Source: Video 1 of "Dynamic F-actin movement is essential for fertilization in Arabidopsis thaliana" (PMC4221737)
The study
In flowering plants a pollen tube delivers two immotile sperm cells to an ovule, one for the egg cell and one for the larger central cell. Flowering plants have no centrosome, so the authors use live imaging, genetic disruption and inhibitors to ask what part the cytoskeleton plays in fertilization.

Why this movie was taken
It is the wild-type recording of a living ovule during fertilization, for comparing central cell F-actin with the sperm nuclei over time. Green is Lifeact-Venus, which labels F-actin, expressed only in the central cell (FWA promoter). Red ovals are sperm chromatin (H3.10-mRFP1, carried by the pollen); red lines are autofluorescence marking the central cell outline. Single panel. The methods describe dissected ovules placed in front of growing pollen tubes on medium, filmed by spinning-disk confocal over several z-planes. One image every 30 s; the printed clock runs from 00:00 to 15:00 (min:s). No scale bar is given.

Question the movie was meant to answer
Where are the two sperm nuclei over time, and how is the central cell F-actin arranged relative to them?

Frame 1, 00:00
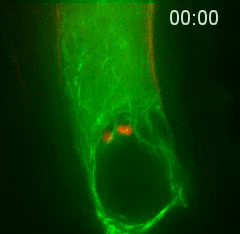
Double fertilization in this ovule has reached the stage where both sperm have been delivered and lie close together. Normally, a pollen tube bursts into a synergid and releases two immotile sperm near the boundary between the egg and the central cell. One fuses with each, and each sperm nucleus must then reach its partner's nucleus. In many animals a sperm-derived centrosome organizes microtubules for that journey, but flowering plants have none, so the movie tests whether central cell F-actin is arranged in a way that could move a nucleus.

The two H3.10-mRFP1 nuclei are still compact and side by side, at the edge of a large Lifeact-free space. That space is probably the egg apparatus, which does not express the reporter and around which the central cell wraps, though a central cell vacuole would also look empty. The central cell has a living actin network: fine cables run through its cytoplasm, and thicker bundles line the space. Filaments arch over the sperm nuclei and one passes between them, but neither nucleus has a clear actin structure of its own. A single image cannot show whether the sperm have fused with their targets, or which nucleus is bound for which cell.

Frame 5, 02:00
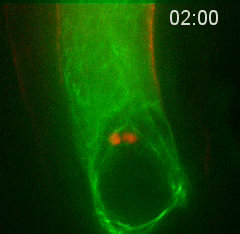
The sperm have not begun separate journeys to the egg and central cell nuclei: both H3.10-mRFP1 nuclei shift together by less than about one nuclear length and end up level and nearly touching. They creep by no more than about a quarter of a diameter in the first minute, make the largest part of the shift in one 30 s step, then nearly stop. The walls stay put, so this is a local displacement. In other live imaging of Arabidopsis, the gametes merge about 7 minutes after pollen tube discharge (PMC9909283); this pair may still be in that waiting period, although fusion cannot be seen here.

The central cell meanwhile rearranges its F-actin around them. The rounded arch gives way to a tent of fine filaments peaking just above the pair, with strands descending along both flanks of the Lifeact-free space. This probably reflects bundle sliding and turnover, which could nudge the sperm, but a shifting cell boundary could move both together. No actin structure clearly encloses either nucleus.

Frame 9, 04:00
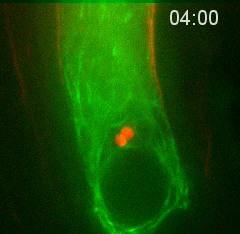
The two sperm nuclei now change their positions relative to each other, the first hint of unequal movement. They stay nearly still for 30 s, then by 03:00 their centres come closer than one nuclear diameter in the image, so one partly overlies the other, and the oblong nucleus rounds up. The pair is therefore probably rolling in depth as well as in the plane. Over the next minute it turns from nearly level to steeply tilted: one nucleus rises toward the main body of the central cell while the other swings beneath it, nearer the Lifeact-free space. The upper nucleus may be the one bound for the central cell, but a passive roll of two sperm still held together would look the same, and neither has left the delivery site.

The central cell's actin tent fades, leaving a short arc over the pair, and a fine strand appears beneath it by 04:00. Long cables sharpen along one flank of the cell. Turnover or sliding is likely, though filaments may also pass out of the plane. Both H3.10-mRFP1 nuclei jump in brightness at 03:30, but so does the wall autofluorescence, so this reports imaging rather than chromatin. Still, no actin structure clearly surrounds just one nucleus, so there is no firm sign that either has entered the central cell.

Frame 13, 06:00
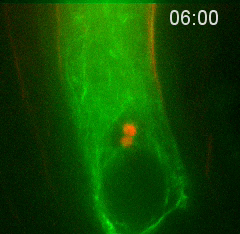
The sperm pair is still held at the delivery site, but it keeps turning until the nuclei stand almost end to end along the central cell's long axis. Most of the turn is done by 05:00. Their overlap lessens, yet they remain in contact and the upper nucleus advances only a fraction of its own width. This is not yet migration, and a passive roll of two sperm still held together remains possible. The lower nucleus dims after 05:00, more likely because it tips out of the focal plane than because its chromatin is loosening.

The central cell's short arc straightens into an oblique strand beside the upper nucleus by 04:30. Its actin edge then lies farther off, leaving a Lifeact-poor pocket around both nuclei, while the strand beneath fades. The pocket fits sperm still outside the central cell's cytoplasm, in the gap against the egg, though out-of-plane filaments could be missed. Cables along the flank keep remodelling, so the network is active without visibly gripping either nucleus.

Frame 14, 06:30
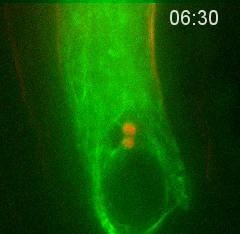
The two sperm nuclei are now almost exactly end to end along the central cell's axis, and a narrow gap opens between them for the first time since they closed up at 03:00. The lower nucleus makes most of this adjustment, swinging under its partner and slightly toward the Lifeact-free space. The upper one hardly moves, so this is not yet migration into the central cell. The two H3.10-mRFP1 signals become closer in brightness only because the upper nucleus dims while the lower one stays as it was. A shift in depth could explain this, but it does not show why the lower nucleus had dimmed earlier.

Central cell F-actin comes closer to the pair. A strand sharpens along the rim of the space up to the lower nucleus, and a faint one bends toward the upper. Lifeact haze partly fills the pocket above the upper nucleus, leaving the darkest part to one side. The actin may be starting to engage a sperm, perhaps around fusion, but filaments passing at another depth would look similar, and no cage surrounds either nucleus.

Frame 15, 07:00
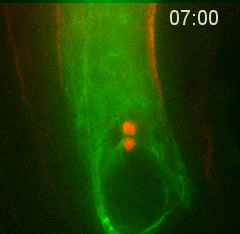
The two sperm nuclei begin to draw apart, though only slightly. The gap that opened at 06:30 widens, and their centres separate by roughly a fifth of a nuclear diameter. The upper nucleus edges toward the main body of the central cell and the lower one toward the Lifeact-free space. Movement in opposite directions is harder to explain by a drift of the whole pair. It could mean that the two sperm are losing their attachment as each engages its own target, but further tilting could also produce so small a change.

In the central cell, the actin strand along the rim of the space now steepens toward the gap between the nuclei, while the oblique strand beside the upper nucleus largely fades. The strand may mark the cell's edge passing between the sperm, but no actin surrounds either one. H3.10-mRFP1 brightens along with wall autofluorescence while Lifeact dims broadly, so these intensity shifts probably reflect imaging rather than chromatin change or actin loss.

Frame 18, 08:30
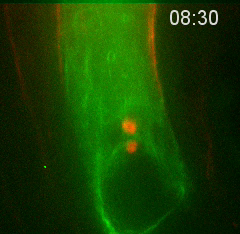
The two sperm nuclei are now being sorted to opposite sides of the central cell's edge. Their gap widens in every 30 s step, and their centres end about two fifths of a nuclear diameter farther apart. This steady parting makes the slight separation at 07:00 more likely to be real, although some tilt may contribute. Both nuclei contribute: the upper creeps into the central cell side, while the lower moves about twice as far, toward the Lifeact-free space. In other live imaging, sperm nuclei moving off in different directions marks the start of their journeys after membrane fusion (PMC9909283).

The central cell's rim strand reaches the gap by 07:30, and by 08:00 strands from both flanks converge there into an arch over the lower nucleus. The arch blurs by 08:30 but still passes between the nuclei. The upper sperm has therefore probably fused with the central cell, while the lower lies on the egg side, supporting the idea that the space is egg apparatus. Plasma membranes are unlabelled, so fusion is inferred.

Lifeact now surrounds the upper nucleus more closely, and a faint strand extends from it into the central cell by 08:30. This may be the first actin engagement, but sustained migration has not begun.

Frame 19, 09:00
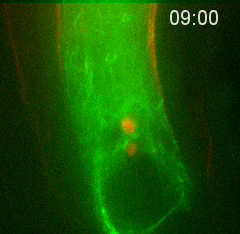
The two sperm nuclei part faster than before, by about 0.3 of a nuclear diameter in this single 30 s step, roughly twice the earlier pace. The lower one does more of it, moving on toward the Lifeact-free space, while the upper one advances only slightly into the central cell. They are probably no longer held together. The lower nucleus also dims sharply, much more than its partner, although the wall signal is unchanged. It may be sinking out of focus as it moves deeper into the egg side, and chromatin loosening cannot be judged from one frame.

Central cell F-actin sharpens into a short, bright strand that rises along one flank of the lower nucleus and enters the gap, which supports a cell boundary running between the sperm. Above the upper nucleus, the single faint strand seen at 08:30 gives way to a diffuse mesh. Lifeact brightens throughout the cell, so this is weak evidence for new actin recruitment. The nucleus is probably inside central cell cytoplasm, but no clear cage or directed pull is visible yet.

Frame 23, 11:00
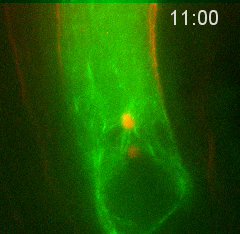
The central cell's F-actin now appears to engage one sperm nucleus, the upper one. Strands reach its trailing side by 09:30 and fan down both flanks of the egg-side space by 10:00. By 11:00 several filaments meet at it: a side arm joining a forked strand, two near-parallel strands toward the lower nucleus, a short spur, and denser Lifeact on its inward face. That inward Lifeact rises steadily, from about 10% to about 25% above the cytoplasm on either side, so it is a local build-up rather than only a brighter cell. This lopsided, aster-like array suggests that the nucleus is inside central cell cytoplasm and coupled to its actin. The strand seen in the gap at 09:00 may therefore have been an early part of this array rather than just the cell boundary.

The upper nucleus advances about a third of its diameter, mostly by 10:00, as the array takes shape, then only creeps. Its partner moves a little farther toward the egg side, stays dim without widening, and has no matching array. Actin could be pulling or pushing the upper nucleus, or merely gathering around it. Its H3.10-mRFP1 brightens at 10:00 together with the walls and background, which is mostly an imaging change. The filaments' persistence rules out a flicker, though a lasting focus shift could still have revealed some existing ones.

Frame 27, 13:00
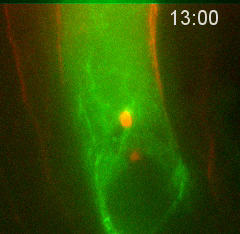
The central cell keeps actin on the upper sperm nucleus while remodelling it, and the two nuclei go on parting slowly. Their separation grows by a little over half a nuclear diameter in two minutes. The upper nucleus creeps inward and slightly sideways, while the lower moves somewhat farther toward the egg side, mostly after 12:00. With both moving, the parting alone does not show an actin-driven pull.

The trailing strands simplify from a fan to essentially one oblique strand by 13:00. On the inward face, a short filament appears at 11:30, becomes a diffuse arc at 12:00, and is a short spur again by 12:30. Contacts thus turn over while some actin stays at both ends of the nucleus, and Lifeact ahead of it remains about a fifth brighter than in the cytoplasm to either side. This is expected if a moving network carries the nucleus, though trailing actin could also push. The lower nucleus still lacks an array, supporting the view that it lies outside central cell cytoplasm.

Lifeact dims slightly as H3.10-mRFP1-channel background rises, so some finer filaments may simply be lost from view.

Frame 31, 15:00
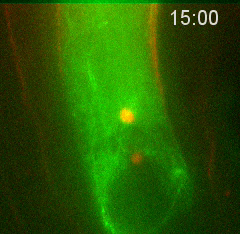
The central cell's sperm nucleus continues its inward creep as its trailing actin link disappears. The two nuclei part by less than a fifth of a diameter up to 14:00, then by about a third in the last minute, the upper one moving slightly more. Its trailing strand steepens and thins by 14:00 and leaves only a short piece detached from the nucleus at 14:30, when a second thin strand slants from near the nucleus to the cell's flank. Both are nearly gone at 15:00, while Lifeact haze stays on the nucleus and its inward face. Movement as these strands vanish makes a push from behind less likely and fits a pull from ahead or the release of a tether. The flank cables also blur, however, so a focus shift may hide the links.

The upper nucleus changes from oval to rounder, by rotation or reshaping; there is no clear chromatin loosening. The lower nucleus moves with the rim of the egg-side space as it draws back, level with a faint Lifeact arc, still without an array of its own.

The recording therefore ends with the sperm sorted and actin associated with only one, before either nucleus is seen to fuse with its partner.

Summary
In flowering plants, two immotile sperm are delivered near the egg–central cell boundary. After fusion, the female cell must bring each sperm nucleus to its own nucleus without a centrosome. This movie shows the early part of that process from the central cell's side.

From 00:00 to 06:00 the sperm pair stays at the delivery site, beside a Lifeact-free space that is probably the egg apparatus. It shifts, closes up and rolls end to end while central cell F-actin remodels around it. A gap opens at 06:30 and widens afterwards. By 08:00 actin strands pass between the nuclei, so the upper sperm has probably entered the central cell.

Between 09:30 and 11:00 filaments converge on that nucleus in a lopsided, aster-like array, which remodels as the nucleus creeps inward. By 15:00 the trailing strands are nearly gone, and the nuclear centres lie about three and a half diameters apart. Both nuclei still look compact, although the lower has been dim since 09:00. Neither plasma membrane fusion nor union with a female nucleus is seen.

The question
The movie answers this partly. Positions are clear: the nuclei are paired through 06:00, just apart at 07:00, and well separated at 11:00 and 15:00, one toward the central cell's main body and the other at the rim of the egg-side space. Each travels only a little more than one nuclear diameter after 07:00.

F-actin first arches over or passes beside the pair without clearly enclosing either nucleus. At 11:00 it is gathered on the upper nucleus alone, with trailing filaments and an inward spur. By 15:00 mostly diffuse Lifeact remains, densest on the nucleus and just ahead of it. Actin is therefore associated with one nucleus, but cause is not shown, and the egg's actin is unlabelled. In maize and tobacco, drugs that disrupt actin stop sperm nuclei at the entry point (PMC5320560), so a causal role here is plausible.

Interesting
1. The lower nucleus moves at least as far as the upper, without an array, and stays at the rim of the egg-side space as that rim retreats. The egg boundary may carry it, or egg actin may move it. I am confident of the movement, but not of the cause. Label the egg membrane and egg F-actin together.

2. Separation begins at 06:30, but a clear array forms only between about 09:30 and 11:00. The upper nucleus moves inward fastest from 08:30 to 10:00, about a quarter of a diameter per minute, roughly twice its pace before or after. Fusion or loss of sperm–sperm attachment may start the parting, with actin taking over as the array forms. My confidence is moderate, because thin or out-of-focus filaments could be missed and the focus may have shifted near 09:00. Mark sperm membranes to time fusion, and disrupt central cell actin to see which phase fails.

3. The pair turns from side by side to end to end before parting, and a second ovule recorded in this study does the same within about three minutes. This could orient each sperm toward its target, or be a passive roll. The turn is clear, but its purpose is a guess. Compare many ovules, and follow fusion-defective sperm, such as *hap2/gcs1* mutants, to see whether turning needs fusion.

